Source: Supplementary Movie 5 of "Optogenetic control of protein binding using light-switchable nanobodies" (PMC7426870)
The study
The authors insert a blue-light-responsive plant domain (AsLOV2) into loops of nanobodies, small single-domain binding proteins, and test whether and how light affects binding to the target protein, both in cells and with purified proteins.

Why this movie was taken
It is part of the tests with purified proteins on a surface; no cells are present. A Ni-NTA agarose bead carries a His-tagged anti-mCherry nanobody with AsLOV2 inserted at one site (LaM8-GG15), mixed with His-tagged GFP as a surface blocker (0.1%:99.9%). The bead sits in 2 µM soluble, untagged mCherry, with which such beads were incubated for at least an hour beforehand. The image is a single-channel confocal view of mCherry fluorescence (grey; brighter means more mCherry), 20X air objective. A 450 nm LED is toggled on and off; a blue box in the lower-left corner marks when it is on. One frame every 30 s for 30 min; timer hh:mm; scale bar 50 µm.

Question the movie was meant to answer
Does the amount of mCherry at the bead surface depend on blue light, and if so in which direction, how fast, and does it repeat over cycles?

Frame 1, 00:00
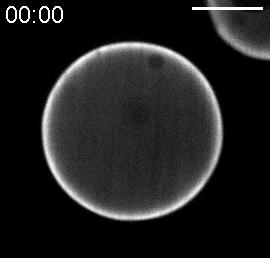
The bead is holding mCherry in the dark state of the switch, since no blue-light marker is shown and a bright shell of mCherry surrounds the agarose. Nickel on the bead captures the His-tags of the LaM8-GG15 nanobody. Because His-tagged GFP takes most of the sites, the nanobody is sparse, and untagged mCherry should stay mainly by binding it. After at least an hour of incubation, binding and release are probably near balance, so shell brightness reports occupancy.

The signal is strongest at the rim and fades inward, probably because the proteins were captured mostly in the outer agarose. The weaker interior signal could be mCherry bound deeper, free in the pores, or out-of-focus light. The surrounding 2 µM mCherry is clipped to black at this display contrast, so the shell clearly holds more than the solution, but by how much cannot be read. A neighbouring bead has a similar rim.

In isolated AsLOV2, blue light bonds the flavin to a cysteine and frees the Jα helix, and darkness reverses this with a time constant of about a minute (55 s in PMC3867380). The experiment asks whether that change, passed through the insertion loop, weakens or strengthens mCherry binding. Weaker binding should dim the shell as mCherry leaves, whereas stronger binding should recruit more from solution. This single frame sets the baseline and cannot show the direction.

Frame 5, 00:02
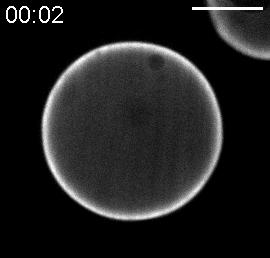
The bead's mCherry shell did not visibly change over these first two minutes in the dark, so binding and release by LaM8-GG15 appear balanced, as expected after the long incubation. The rim keeps its brightness and its inward fade, and the neighbouring bead's rim also holds steady. A steady level does not mean that the molecules are fixed in place: bound mCherry may still be exchanging with the 2 µM pool, but this view reports only the net amount.

The flat baseline also argues against noticeable photobleaching from imaging, or steady loss of His-tagged nanobody from the nickel, on this timescale, although exchange with fresh mCherry could hide slight bleaching. The light used to image mCherry is probably too long in wavelength to excite the LOV2 flavin, so the switch should still be in its dark state. A change in the shell once the 450 nm light comes on would therefore be easier to attribute to the light.

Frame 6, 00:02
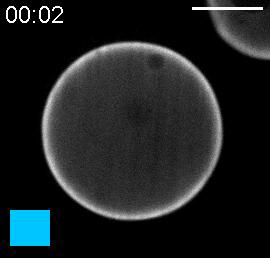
The bead's shell is losing mCherry as the 450 nm light comes on, so blue light appears to weaken LaM8-GG15's hold on its target. The marker is now on, and within one 30 s step the outermost shell has lost about 15% of its displayed brightness, all the way around, after two steady minutes. The neighbouring bead's rim dims too, so the response is not local to one patch.

Light should drive the AsLOV2 flavin reaction and Jα unfolding within about a second. Probably that strain reaches the nanobody's binding face through the insertion loop and speeds mCherry release or slows rebinding, and the freed protein diffuses away. The rim remains much brighter than the interior, so much mCherry is still bound.

The dimming fades with depth: agarose more than about 13 µm below the surface does not dim at all. The interior signal is therefore not mainly out-of-focus shell light. A simple darkening of mCherry by blue light is also hard to fit, since it should have dimmed the interior as well. Slow recovery of the shell in darkness would further favour unbinding.

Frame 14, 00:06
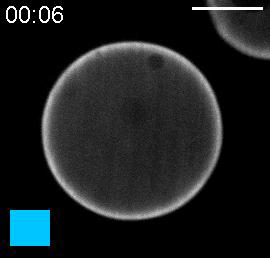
The bead keeps losing mCherry while blue light stays on, and the loss is slowing, as LaM8-GG15 approaches a lower balance between binding and release. The shell dims by a further tenth or so over these four minutes, most of it in the first two, all around this bead and on its neighbour.

The interior now joins in, but late: it rises a few percent just after the light comes on, then falls by about a tenth. Bound and free mCherry should look much the same here, so release alone would change nothing locally; the signal changes only when mCherry moves. The sequence suggests that mCherry freed from the shell first spreads inward as well as out, and that the deeper agarose then drains slowly. A small final step up is shared by all depths and both beads, so it is probably a focus or imaging shift.

The gradual tail fits net unbinding better than an instant effect of blue light on mCherry fluorescence, although slow bleaching by the LED could add to it. The bright shell that remains suggests that lit nanobody still binds mCherry at 2 µM, only more weakly; some nonspecific retention or unswitched nanobody could also contribute. Recovery in darkness remains the key test of reversibility.

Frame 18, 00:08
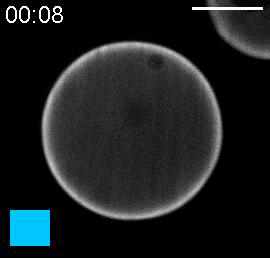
The bead has nearly settled at a lower occupancy under continuous blue light, with lit LaM8-GG15 now binding and releasing mCherry at close to equal rates. Over these two minutes, the shell loses only about 1% more on this bead, and the neighbour's rim changes as little. The interior falls about 2%, as if the deeper agarose is still draining.

This near-plateau, far below the first rapid loss, limits what LED bleaching or shedding of nanobody from the nickel could add: together they can account for less than about 1% of the shell per minute, unless fresh mCherry hides some bleaching. Holding the level probably takes continued light: AsLOV2 molecules that relax are quickly re-excited, so most stay in the lit state.

The remaining bright rim therefore looks mostly like a true lit-state balance, or a fraction that light cannot release, rather than an unfinished release. Only darkness can show whether the lost mCherry returns.

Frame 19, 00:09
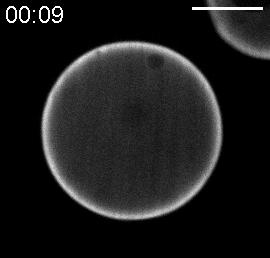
The bead is regaining mCherry now that the blue light is off, so LaM8-GG15 appears to be recovering its stronger dark-state grip. The marker has gone, and within one 30 s step the shell has won back nearly 40% of what it lost, all around the bead and likewise on its neighbour. The interior does not brighten with it and slips by about 1%.

In the dark, the AsLOV2 flavin–cysteine bond breaks spontaneously and Jα refolds, with a time constant near 55 s in the isolated domain (PMC3867380). That probably restores the nanobody's binding face, which then captures mCherry from the 2 µM pool. For unmodified LaM8, the reported binding constants predict capture within a few seconds at this concentration (PMC10138814), so LOV2 relaxation or mCherry supply is more likely to set the pace.

The return argues against permanent mCherry bleaching or nanobody loss as the main cause of the dimming: the binding sites stayed on the bead. Whether recovery is complete is not yet clear.

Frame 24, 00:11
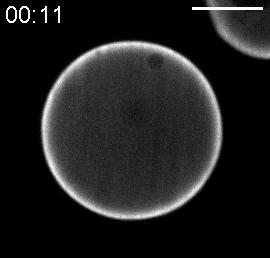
The bead keeps recruiting mCherry in darkness as more LaM8-GG15 returns to its tighter-binding state. The shell brightens step by step all around the bead, regaining almost all of its loss by about two minutes after the light went off, and the neighbour's rim does the same.

The interior lags behind. It dips slightly while the shell is filling fastest, then begins to rise, gaining about 6% from its low point. Newly restored sites in the outer agarose probably intercept incoming mCherry and draw some from deeper pores; only when they are nearly full does more reach the inside.

This gradual rise is what the earlier note asked for as support for rebinding. The shell's pace, roughly half refilled within a minute, is close to the 55 s relaxation of isolated AsLOV2 (PMC3867380), so the inserted domain need not relax unusually slowly. Limited mCherry supply to the crowded shell could contribute. The slowing suggests an approach to the dark-state balance, while the interior is still filling.

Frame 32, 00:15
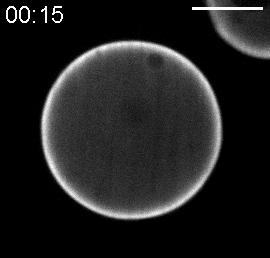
The bead's shell has settled back into a dark-state balance, with LaM8-GG15 there capturing and releasing mCherry at about equal rates. Over these four minutes without blue light, the shell stays bright all around the bead and on its neighbour, with no change beyond flicker. Nearly all the refilling of the shell was therefore over within about two minutes of the light going off.

The deeper agarose has not settled: its signal keeps climbing, by about 5% over the same period. mCherry is probably still working its way inward, delayed by repeated capture and release on the way. Any AsLOV2 still relaxing in the shell is now too little to see.

The dark plateau, brighter than the level held under light and within about 1% of the shell's level just before the light, suggests two occupancies set by the state of the switch. It gives no sign that nanobody is being shed in quantity, although a small damaged fraction could go unnoticed. A second light pulse that dims the shell to a similar level would show that the switch still works after one full cycle.

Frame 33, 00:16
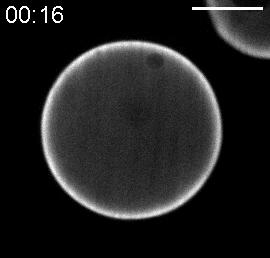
The bead's shell stays at its dark-state balance, with no visible net gain or loss of mCherry over this single 30 s step. No blue-light marker is shown, and the shells of both beads hold their brightness within flicker, while the interior does not change measurably in so short a time.

LaM8-GG15 therefore seems to have finished its visible recovery in the shell, even though the deeper agarose was still filling slowly over the preceding minutes. The stable shell also gives a fresh baseline for the next light pulse, so a sharp drop then could not easily be put down to drift, bleaching by the imaging light, or nanobody leaving the nickel. It does not yet show that the switch works twice; that needs the light to come on again.

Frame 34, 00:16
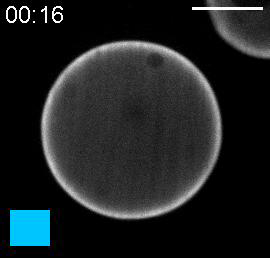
The bead's shell is shedding mCherry again as the second blue-light pulse begins, so LaM8-GG15 still switches to its weaker-binding state after a full cycle of light and dark. With the marker back on, the outermost shell has lost about 16% of its brightness within one 30 s step, all around the bead and likewise on its neighbour, while the deep interior gains about 3%.

This drop follows a flat dark baseline in the shell, so drift or gradual nanobody loss cannot easily explain it. Most of the recovered sites must have kept a working AsLOV2 as well as the ability to bind mCherry.

Opposite changes in shell and interior fit mCherry leaving the shell in both directions, and do not fit a general dimming of mCherry by blue light. The paper's companion bead movie agrees: with LaM8-AK74, blue light brightens the shell.

Loss is faster than refilling, which needed about two minutes. That asymmetry fits the switch: light drives AsLOV2 within about a second, whereas return needs spontaneous relaxation and perhaps mCherry resupply. Release by the lit nanobody is probably much advanced within tens of seconds.

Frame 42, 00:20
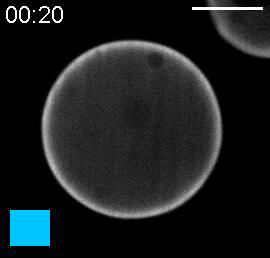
The bead keeps losing mCherry under the second blue-light pulse, and LaM8-GG15 is again moving toward its weaker-binding balance. After the sharp first drop, the shell dims by roughly another tenth over these four minutes, mostly early, but still by about 1% per minute at the end. The neighbouring bead's rim fades in the same way.

The interior, which had brightened slightly when the light came on, now falls by about 14%. As in the first pulse, the deep agarose follows the shell late, as expected if mCherry must diffuse outward, rebinding several times before it escapes.

The fast loss and slow tail both repeat, so the kinetics as well as the direction of the response seem reproducible. AsLOV2 probably switches almost at once in both pulses. The tail is more likely mCherry draining from deeper in the bead, or a slower-releasing fraction of nanobody.

Much mCherry again stays on the bead, as expected if light weakens binding without abolishing it. Some LED bleaching could add to the tail, so recovery in the next dark period would test how much of this loss is reversible.

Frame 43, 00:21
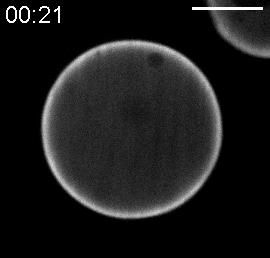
The bead is taking mCherry back up now that the second blue-light pulse has ended, so LaM8-GG15 is returning to its tighter-binding state for a second time. The marker is gone, and within one 30 s step the shell has regained about 30% of what it lost, all around the bead and likewise on its neighbour. The interior does not gain and slips by about 1%.

Any lag is shorter than one frame interval. A good share of the AsLOV2 has therefore probably relaxed already, as its roughly one-minute time constant predicts, and mCherry is reaching the freed sites in the outer agarose. As after the first pulse, this early rise is probably only part of the refilling.

The direction of both light-off responses now repeats. At least part of the loss under the second pulse was therefore reversible, which leaves less room for LED bleaching or nanobody loss. Whether all of it returns depends on the shell regaining its earlier dark level.

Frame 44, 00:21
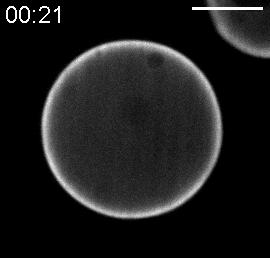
The bead gains still more mCherry within this single 30 s step of darkness, as more LaM8-GG15 returns to its tighter-binding state. The shell brightens by about 8% all around the bead, as much as in the step before, and its neighbour's rim follows; roughly 60% of the loss is now recovered. The deep interior slips by another percent or two, so the outer agarose is probably catching nearly all the incoming mCherry and perhaps drawing some out from below.

Because the gain continues undiminished beyond the first dark step, this second recovery is again gradual, unlike the abrupt loss when the light came on. AsLOV2 domains relaxing one by one would add binding sites in this way, and each new site must then be filled. Simple one-step relaxation should slow from the start; two equal steps suggest that the light went off partway through the earlier interval, or that filling trails the return of sites. The movie cannot separate these. A purely instantaneous blue-light effect on mCherry fluorescence fits poorly, since it should have ended with the light. The shell has not yet levelled off, so full recovery remains to be shown.

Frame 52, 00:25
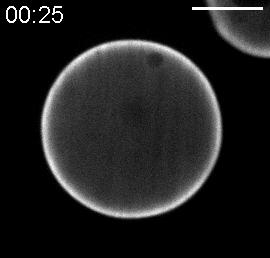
The bead's shell finishes most of its second refilling and settles toward a dark-state balance, as LaM8-GG15 regains its tighter grip on mCherry. Over these four minutes of continued darkness, the shell brightens all around, mainly in the first minute and a half, and then creeps up by only a percent or two. The neighbouring bead's rim follows.

The interior behaves differently: after its low point at the start of this period it climbs steadily by about 12%, and is still rising at the end. mCherry is probably passing the nearly filled outer sites and being captured deeper, as it was after the first pulse. Out-of-focus shell light cannot explain this rise, because the shell has almost stopped changing.

The second recovery therefore has much the same course as the first: about 90% of the shell's regain within two to two and a half minutes, then a slow tail. That repeat suggests the same steps set the pace, probably AsLOV2 relaxation together with mCherry supply and capture, with no large slowing from repeated illumination.

Most of the loss under the second pulse, including its slow tail, was reversible, so LED bleaching or nanobody damage played at most a small part.

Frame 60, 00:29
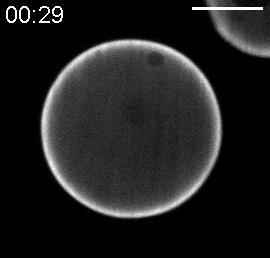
The bead's shell holds its dark-state balance for these last four minutes, with LaM8-GG15 there again capturing and releasing mCherry at about equal rates. No blue-light marker is shown, and the shells of both beads keep their brightness to within about 1%. The deep interior is slower and gains another 5% or so, levelling toward the end, which suggests that mCherry is still moving inward long after the shell has refilled.

The shell settles about 2% below the plateau it held before the second pulse. A little nanobody damage or loss, bleaching, or a slight focus shift could explain that; nearly all of the response is still reversible.

Two full cycles now give the same answer: light lowers mCherry at the bead surface, about two thirds of it within 30 s, and darkness restores most of it in about two minutes. That fits AsLOV2 reversibly weakening the nanobody's grip without abolishing it. The opposite timing of shell and interior, and the shell's brightening under the same colour of light in the paper's LaM8-AK74 bead movie, make a direct blue-light effect on mCherry unlikely. The movie cannot separate faster release from slower rebinding.

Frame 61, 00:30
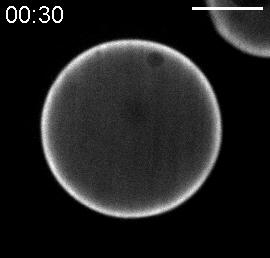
The bead ends the movie at its dark-state balance, with no visible net gain or loss of mCherry in this last interval. No blue-light marker is shown, and the shells of both beads hold their brightness within flicker, as do the interiors over this one step. LaM8-GG15 therefore appears to have finished its visible recovery from the second pulse. The shell closes the half hour only 3–4% below its starting level, so little nanobody can have left the nickel.

Because the switch sits in its tighter-binding state without any light, holding mCherry on the bead is its resting condition, and the lower occupancy lasts only while blue light keeps AsLOV2 excited. This steady brightness reports the net amount only: single mCherry molecules are probably still exchanging with the 2 µM pool. How much the affinity changes cannot be read from one mCherry concentration; that would need a titration or separate binding kinetics in light and dark.

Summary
The nickel bead displays sparse LaM8-GG15, which captures mCherry from solution, so shell brightness reports the balance between binding and release. In darkness the shell was bright and steady from 00:00 to about 00:02. When blue light came on at about 00:02, the shell lost about 15% of its displayed brightness within one 30 s step, then more slowly to about 23%, nearly levelling off by 00:06–00:08. After the light went off at about 00:09, the shell refilled almost completely in about two minutes and stayed level until 00:16. A second pulse from 00:16 to about 00:20 repeated the fast loss and slow tail. Darkness again restored most of the shell by 00:23–00:25, and it held to 00:30. The neighbouring bead followed the same course.

The deep interior lagged. It rose slightly when light emptied the shell, then fell by 10–14%; in darkness it dipped while the shell refilled, then climbed for several minutes more. This fits mCherry moving between shell, interior and solution.

The likely mechanism, known from isolated AsLOV2 rather than seen here, is that light unfolds Jα. The resulting strain probably passes through the insertion loop and weakens the nanobody's grip, and refolding in darkness restores it.

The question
Yes: mCherry at the bead surface depends on blue light, and light lowers it. The shell is dimmer under light at 00:08 than in darkness at 00:00 or 00:16. About two thirds of the loss occurs within 30 s, with a tail of a few minutes. Recovery is about half done within a minute and about 90% within two, or slightly more in the second cycle; the shell at 00:30 is within 3–4% of its starting brightness. Both cycles agree.

The movie answers direction, approximate speed and repeatability clearly. A direct effect of blue light on mCherry is unlikely, because the interior does not dim with the shell and because the paper's companion bead movie with LaM8-AK74 shows the shell brightening under blue light. A light-insensitive nanobody would be the stricter control. The movie cannot give affinities or separate faster release from slower rebinding.

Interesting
1. The shell loses mCherry faster than it regains it. The refilling pace is close to the 55 s relaxation of isolated AsLOV2 (PMC3867380), and unmodified LaM8 should fill within seconds at 2 µM (PMC10138814), so LOV2 relaxation probably limits it, with mCherry supply a possible contributor. I am confident of the asymmetry and moderately confident of the cause. Comparing fast- and slow-relaxing LOV2 mutants, and several mCherry concentrations, would separate them.

2. Much mCherry stays on the shell at the lit plateau. Lit nanobody may still bind at 2 µM, or some mCherry may be held by unswitched nanobody or nonspecifically. The residue is clear, and weaker lit-state binding is a moderately confident reading. A mCherry titration under light, varied LED power and beads carrying only GFP would test this.

3. The interior responds late and at first in the opposite direction to the shell. In the LaM8-AK74 movie the interior also first moves opposite to its shell, although there the light has the reverse effect, so the interior seems to follow exchange with the shell rather than the lamp. Diffusion slowed by rebinding is my reading, with moderate confidence; it rules out out-of-focus shell light as the main interior signal. Photobleaching recovery at different depths, and smaller beads, would test it.

